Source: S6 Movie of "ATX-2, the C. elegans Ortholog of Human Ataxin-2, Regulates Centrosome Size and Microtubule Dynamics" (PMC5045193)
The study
The authors reduce or mutate ATX-2, the worm ortholog of human Ataxin-2, in early C. elegans embryos and examine centrosomes, microtubules and cell division. ZYG-1 is a kinase needed for centriole duplication.

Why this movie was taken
To follow ZYG-1 at centrosomes over time in living embryos, rather than at one fixed stage. It uses the temperature-sensitive mutant atx-2(ne4297); a companion movie uses atx-2(RNAi). Left panel: control. Right panel: atx-2(ne4297). Both embryos express GFP-ZYG-1-C-term (residues 217–706, lacking most of the kinase domain but including the part sufficient for centrosome targeting), shown in grey. The paper treats the intense small spots as centriolar signal and the signal around them as pericentriolar. Spinning-disk confocal time-lapse of the first cell cycle; 15 frames, 1 min apart, clock in min:s from -07:00 to +07:00, with 0 at first metaphase. Scale bar 5 µm. The temperature during filming is not stated.

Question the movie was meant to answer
How does the GFP-ZYG-1-C-term signal at centrosomes behave over the first cell cycle in the mutant, compared with control?

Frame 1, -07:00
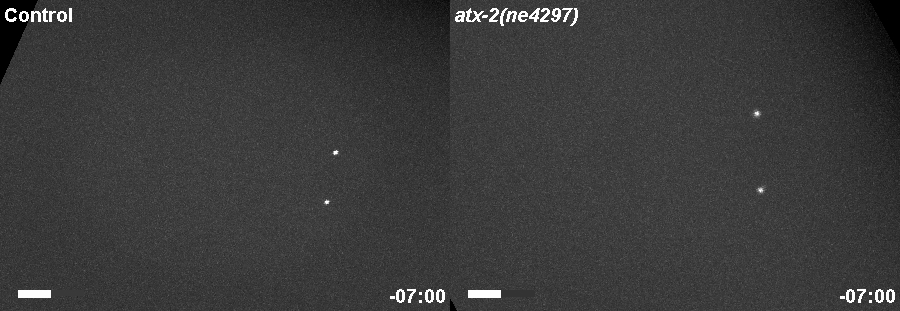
Each panel shows a one-cell worm embryo whose centrosomes were built around the pair of centrioles delivered by the sperm. Normally the two centrioles separate, each recruits pericentriolar material (PCM) to nucleate microtubules, and each templates one daughter centriole. By mitosis, each spindle pole therefore holds a mother-daughter pair. ZYG-1 starts that duplication by bringing SAS-6 and SAS-5 to the mother. The reporter here lacks most of the kinase domain, so it shows where and how much ZYG-1 fragment docks, not kinase activity. The experiment asks whether losing ATX-2, an RNA-binding protein that could act on ZYG-1 only indirectly, changes that docking as centrosomes mature and then disassemble their PCM.

Seven minutes before metaphase, both embryos already have two separated centrosomes, each marked by one intense GFP-ZYG-1-C-term focus above a dim, even cytoplasmic pool. This fits prophase, around pronuclear migration or meeting, though the pronuclei are unlabelled. Both pairs lie off-centre, probably still toward the sperm-derived posterior. The control foci are compact, about 8 µm apart; the mutant's are about 12 µm apart, and each has a faint fringe, possibly early pericentriolar signal. Focus or embryo orientation could also explain these differences, so one time point cannot settle it.

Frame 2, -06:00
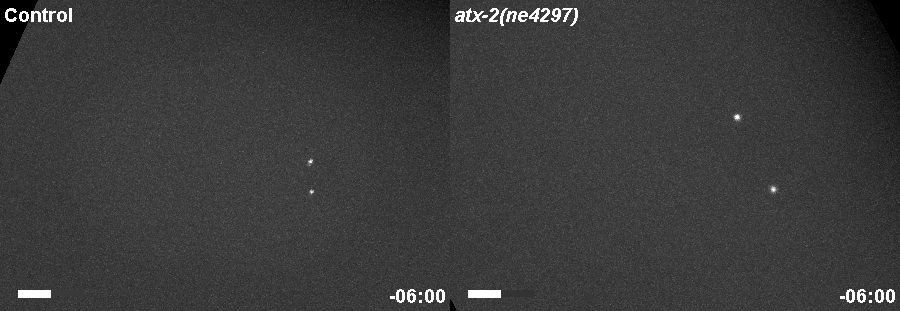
The centrosome pairs are now being repositioned, probably with the pronuclei they are attached to, as the embryos prepare to set up the spindle. The control pair shifts about 3 µm toward the cell centre in this minute. That fits centration, which other work attributes largely to dynein pulling on astral microtubules. Its foci also appear to draw together, from about 8 to 4.5 µm. They are probably tilting in depth as the pair turns, since centrosomes held on opposite sides of the pronuclei rarely converge. The mutant pair hardly moves as a whole and stays about 12 µm apart, but swings roughly 25° toward the presumed long axis. One such swing could be the start of alignment or simply rocking.

The mutant centrosomes now carry somewhat brighter GFP-ZYG-1-C-term foci with a soft surround, while the control foci look smaller and dimmer. More fragment may be docking without full ATX-2 function, but the control's tilt could lower its signal through defocus.

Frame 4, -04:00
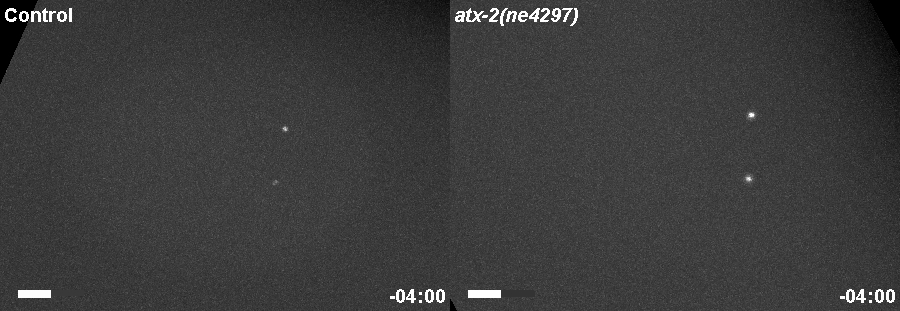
The control centrosomes are still centring, probably with their attached pronuclei: the pair moves about 4.5 µm along the long axis toward the cell middle, mostly in the first minute, when it also slides about 3 µm sideways. Its projected spacing returns from 4.5 to about 8 µm, supporting the idea that the earlier convergence was tilt in depth. The mutant pair advances less than 2 µm, shortens in projection from 12 to just under 10 µm and swings back until it lies nearly across the presumed long axis. Its earlier swing toward that axis was therefore probably rocking rather than committed alignment. Weaker microtubule pulling could explain this, but so could different stage timing or tilt.

The mutant centrosomes keep bright GFP-ZYG-1-C-term foci with a soft surround throughout, so their higher signal is sustained. The control foci dim and only one partly recovers, even as their spacing reopens, so tilt alone is a less convincing explanation. Greater docking or retention of the fragment in the mutant is likely, though focal depth remains uncontrolled.

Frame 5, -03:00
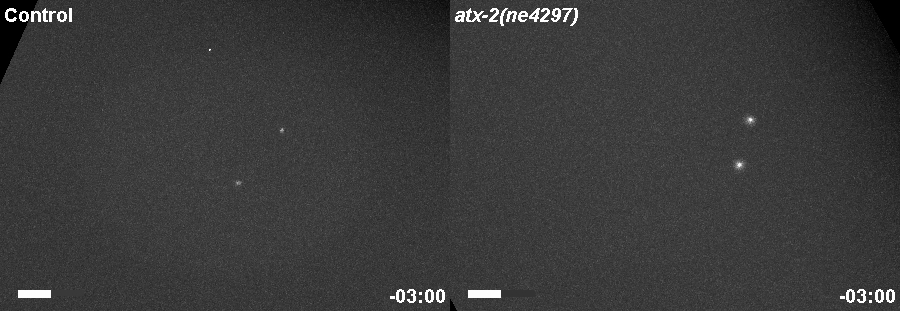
The mutant centrosomes now hold more GFP-ZYG-1-C-term outside the centrioles: at both, a wider pericentriolar halo surrounds a smaller intense core. As centrosomes normally enlarge toward mitosis by adding PCM, the fragment is probably binding a growing matrix, either newly recruited or spreading from the centriolar pool. Defocus could broaden the signal too, but the cores remain sharp. The control foci stay dim and compact with almost no halo, so the difference now concerns distribution as well as amount.

The control pair moves about 3 µm further, rotates about 30° toward the presumed long axis and widens from 8 to just over 10 µm, consistent with centration and spindle-axis alignment. The mutant pair shifts only about 1 µm, rotates about 10° and shortens from just under 10 to 7 µm. Tilt in depth may explain the shortening, yet both foci stay bright, so real convergence is possible, perhaps from weaker astral forces or looser nuclear attachment.

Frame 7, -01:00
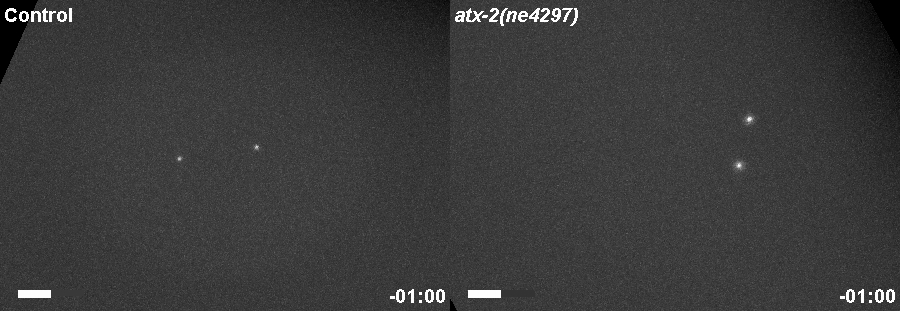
The control embryo finishes centring and aligning its centrosomes just before metaphase, while the mutant's stay put. The control pair moves about 5.5 µm toward the cell middle and rotates about 30° in the first minute. It then turns only about 13° more and almost stops advancing, settling near the presumed long axis about 12 µm apart. This slowing suggests that astral pulling forces have come into balance as the spindle forms.

The mutant pair remains off-centre, nearly transverse and about 7 µm apart. That persistence, with both foci still sharp, makes real shortening likelier than I first allowed, though tilt is not excluded. Other atx-2 mutant embryos often assemble a transverse spindle at the posterior (PMC12426773), so this position fits loss of ATX-2. Too few astral microtubules reaching the cortex could be the reason, but microtubules are unlabelled here.

The mutant centrosomes retain strong GFP-ZYG-1-C-term cores and pericentriolar halos. The control foci sharpen and brighten slightly, especially by the last minute, but spread little, so reaching the spindle stage does not abolish the difference.

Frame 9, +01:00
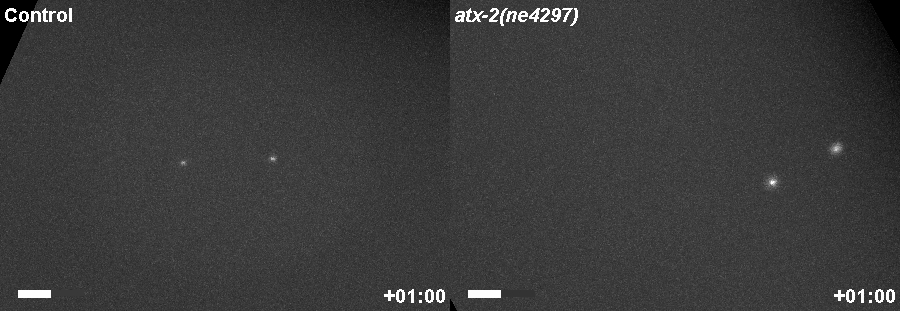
Both embryos pass metaphase, and the control spindle probably enters early anaphase. Its poles separate from about 12 to 13.5 µm, mostly after 00:00, and the presumed posterior pole moves farther. This fits spindle elongation with the stronger posterior cortical pulling known from other work (PMC5829501), though the chromosomes are unlabelled.

The mutant poles separate from about 7 to 9.6 to 11 µm. In the second minute the pair turns nearly 40° toward the long axis and lurches about 8 µm farther off-centre, presumably toward the posterior. Whatever held back early centration, the mutant's centrosomes may still be pulled strongly when close to the posterior cortex. Movement of the whole embryo remains possible, because its outline is too faint to follow.

GFP-ZYG-1-C-term halos broaden at the mutant centrosomes, consistent with more fragment in expanding PCM. One core blurs, perhaps by defocus, while the other stays sharp and looks slightly elongated, possibly a centriole pair. The control foci dim at metaphase and only partly recover, without a comparable halo.

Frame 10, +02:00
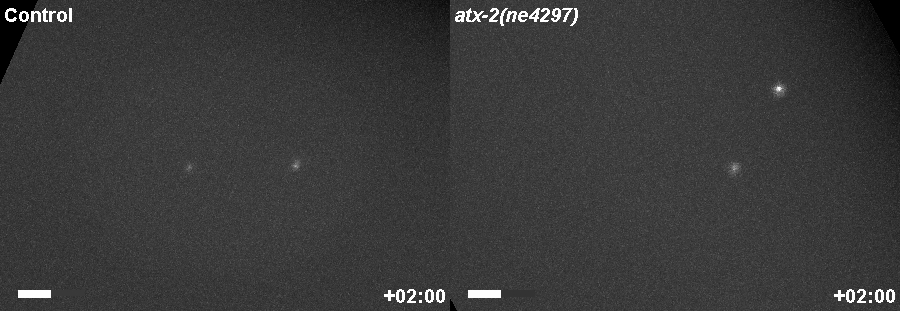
Both spindles are now elongating, probably in anaphase as cortical pulling draws the poles apart. The control poles separate from about 13.5 to 16 µm. The posterior pole moves about 3.5 µm and the anterior pole about 1 µm in the same direction, which fits posterior displacement of the spindle.

The mutant poles separate from about 11 to 14 µm, but the pair swings roughly 30° back toward transverse and moves about 9 µm, partly back toward the middle. The earlier lurch was therefore not sustained posterior pulling. Exaggerated rocking of a poorly anchored spindle could explain the reversal, as could movement of the whole embryo.

If each mutant pole is matched to its nearest previous position, the sharp and blurred GFP-ZYG-1-C-term cores have swapped, so the earlier blur was probably defocus rather than loss. The pericentriolar halos persist at both. The control centrosomes now gain a faint pericentriolar signal of their own: both cores dim, yet the posterior centrosome holds more fragment in total, so defocus alone is unlikely. Control PCM, which normally expands as anaphase begins (PMC5829501), probably binds some fragment too, but this surround is only about a third as strong as the mutant's.

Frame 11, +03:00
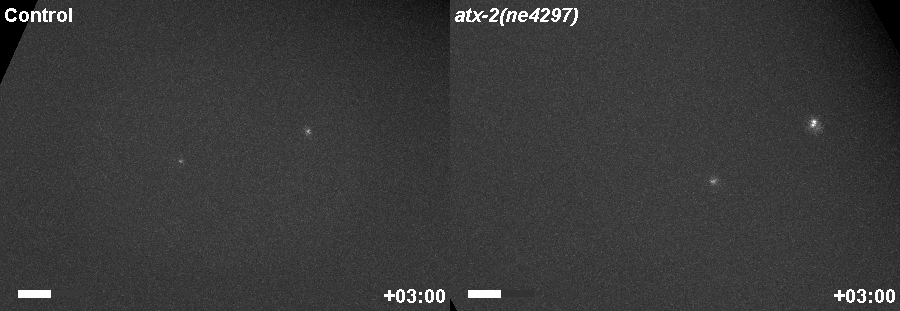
Both spindles continue to elongate, probably in late anaphase, and swing as they lengthen, probably under cortical pulling. The control poles separate from about 16 to 20 µm, with the posterior pole swinging more than 5 µm sideways while the anterior barely moves, fitting the posterior-dominated rocking known from other work. The mutant poles separate from about 14 to nearly 18 µm and turn about 30° back toward the long axis. They move in opposite directions along that axis, so elongation here is not embryo drift; but both also shift to the same side, which drift or rotation could add.

At the outer mutant pole, the GFP-ZYG-1-C-term core now resolves into two foci about 0.5 µm apart, probably mother and daughter centrioles separating; in other worm embryos they do so in anaphase as the PCM is torn apart (PMC3722485). That suggests duplication occurred here. The foci sit off-centre in a broad, lopsided halo, perhaps PCM being stretched by pulling. At the other pole the halo shrinks and dims around a sharper core, possibly early PCM loss or a focus change. The control's faint surrounds weaken again around compact cores.

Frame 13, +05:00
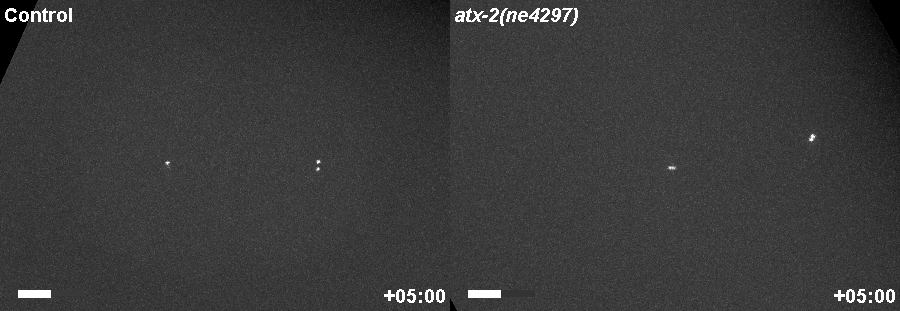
As mitosis ends, both embryos lose GFP-ZYG-1-C-term from the pericentriolar zone and concentrate it at centrioles, probably because PCM is disassembling while centrioles prepare for the next duplication. The mutant's outer halo shrinks sharply by +04:00, and both halos are essentially gone by +05:00. The excess fragment therefore still follows the cell cycle and probably leaves with the PCM, which is unlabelled here. The inner mutant pole dims, then returns as a sharp pair, so focus probably contributed to its earlier dimming.

Control poles each resolve into two foci at +04:00, about 0.5–0.7 µm apart, showing that they too hold centriole pairs. The foci brighten, which could mean fresh ZYG-1 docking or simply better focus. By +05:00 the posterior pair is about 1.1 µm apart, while the anterior pair stays near 0.7 µm with one focus very faint. Mutant pairs are 0.5–0.6 µm apart, close to the control's anterior pair, and remain intense.

Pole separation slows, reaching about 23 µm in the control and 22 µm in the mutant, and the rocking subsides, consistent with telophase.

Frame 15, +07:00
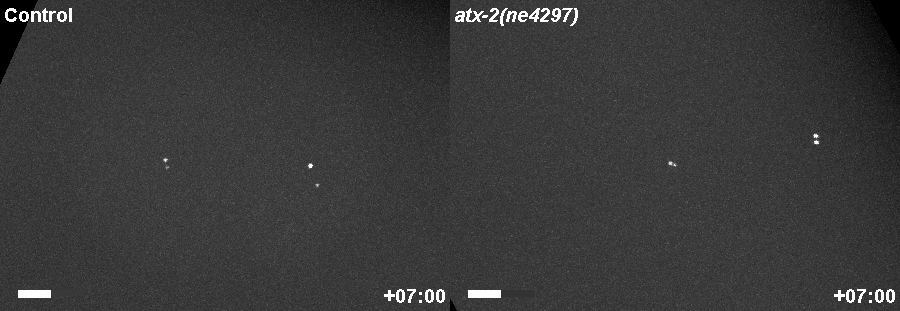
Both embryos have left mitosis, and each pole's centriole pair is moving apart to found two centrosomes for the next cycle. In the control these probably lie in new daughter cells; atx-2 mutants can fail cytokinesis (PMC12426773), and membranes are unlabelled here. The control posterior pair opens steadily from about 1.1 to 2.2 to 3.1 µm, while the anterior pair reaches only about 1.2 µm. That lead fits the stronger posterior cortical pulling known from other work (PMC5829501). The mutant's outer pair reaches about 1.0 µm and its inner pair about 0.7 µm. Both trail the control's posterior pair clearly but its anterior pair only slightly, so a mutant delay in separation is possible rather than shown; tilt or weaker posterior pulling could contribute. Pole spacing stays near 22 µm in both, so elongation is over.

No pericentriolar GFP-ZYG-1-C-term returns, which fits an excess pool that existed only on mitotic PCM. The mutant's centriolar foci remain mostly bright. Control foci dim and then recover unequally, and a mutant focus also nearly vanishes and returns. Such swings suggest depth changes and make fresh docking in the control less likely as the reason its foci brightened.

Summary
A one-cell worm embryo builds its spindle from two centrosomes, whose centrioles are surrounded by pericentriolar material (PCM) that grows in mitosis and is then shed. GFP-ZYG-1-C-term reports where the fragment docks, not kinase activity.

At -07:00 both embryos have two separated centrosomes with similarly intense centriolar foci. The control pair centres and turns to the presumed long axis by -01:00, probably through astral microtubule pulling, while its foci dim. The mutant pair stays off-centre and nearly transverse, and shortens from about 12 to 7 µm. Its foci stay bright, with pericentriolar halos that are wide by -03:00 and broadest from +01:00 to +03:00. The control gains only a faint surround, strongest at +02:00. Both spindles elongate; the mutant's swings erratically but aligns partially, and pole spacing reaches about 22–23 µm in both by +05:00. By then the mutant halos are gone, probably because PCM, which normally peaks in anaphase and then breaks up (PMC5829501), is disassembling. Each pole resolves into two foci, probably a centriole pair. At +07:00 these pairs are separating, the control posterior pair farthest.

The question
In the mutant, GFP-ZYG-1-C-term stays high at centrosomes and spreads pericentriolarly through mitosis; in the control it dims to compact foci with little halo. Total centrosomal signal in the mutant is only about 1.2 times the control's at -07:00, about 5 times at -05:00, roughly 2.5 to 4.5 times from -04:00 to +03:00, and about 1.5 times from +04:00 to +07:00. The gap opens both because the control's signal falls and because the mutant's rises. By +05:00 to +07:00 both embryos show mainly centriolar foci, so the excess depends on cell-cycle stage.

The movie answers the question clearly in direction but only partly in size. It shows one embryo per genotype, focal depth varies (the inner mutant pole dims by +04:00 and returns), the brightest cores are clipped, and filming temperature is unstated. It cannot tell whether the excess reflects more protein, more docking sites or slower release.

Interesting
1. The mutant's centrosomes fail to centre before metaphase, yet its poles later separate as far as in the control. Posterior transverse spindles are frequent in another atx-2 mutant (PMC12426773). However, the atx-2(RNAi) embryo of the companion movie centres and aligns its centrosomes and still builds a halo, so the ZYG-1 excess does not need a misplaced spindle. The failure looks clear in this embryo, although its outline is faint; the cause is a guess. Image tubulin, chromosomes and membrane together, and cut spindles by laser to compare pulling forces.

2. The mutant's halo disappears by +05:00 while its centriolar foci persist, so there may be two docked pools, one held by PCM. The control's faint anaphase surround suggests the PCM pool is enlarged in the mutant rather than new. I am fairly confident of the different timing, less so of the PCM link. Co-image SPD-5, measure recovery after photobleaching in each pool, and deplete SPD-5 to see whether the halo is lost.

3. At +07:00 the mutant pairs are 0.7–1.0 µm apart, whereas the control's are about 1.2 (anterior) and 3.1 µm (posterior). Only the control's posterior pair stands out, so the mutant may lack strong posterior pulling, or its pairs may be delayed or tilted. My confidence is low. Track the pairs in full z-stacks into the second cycle, timed by a nuclear marker.

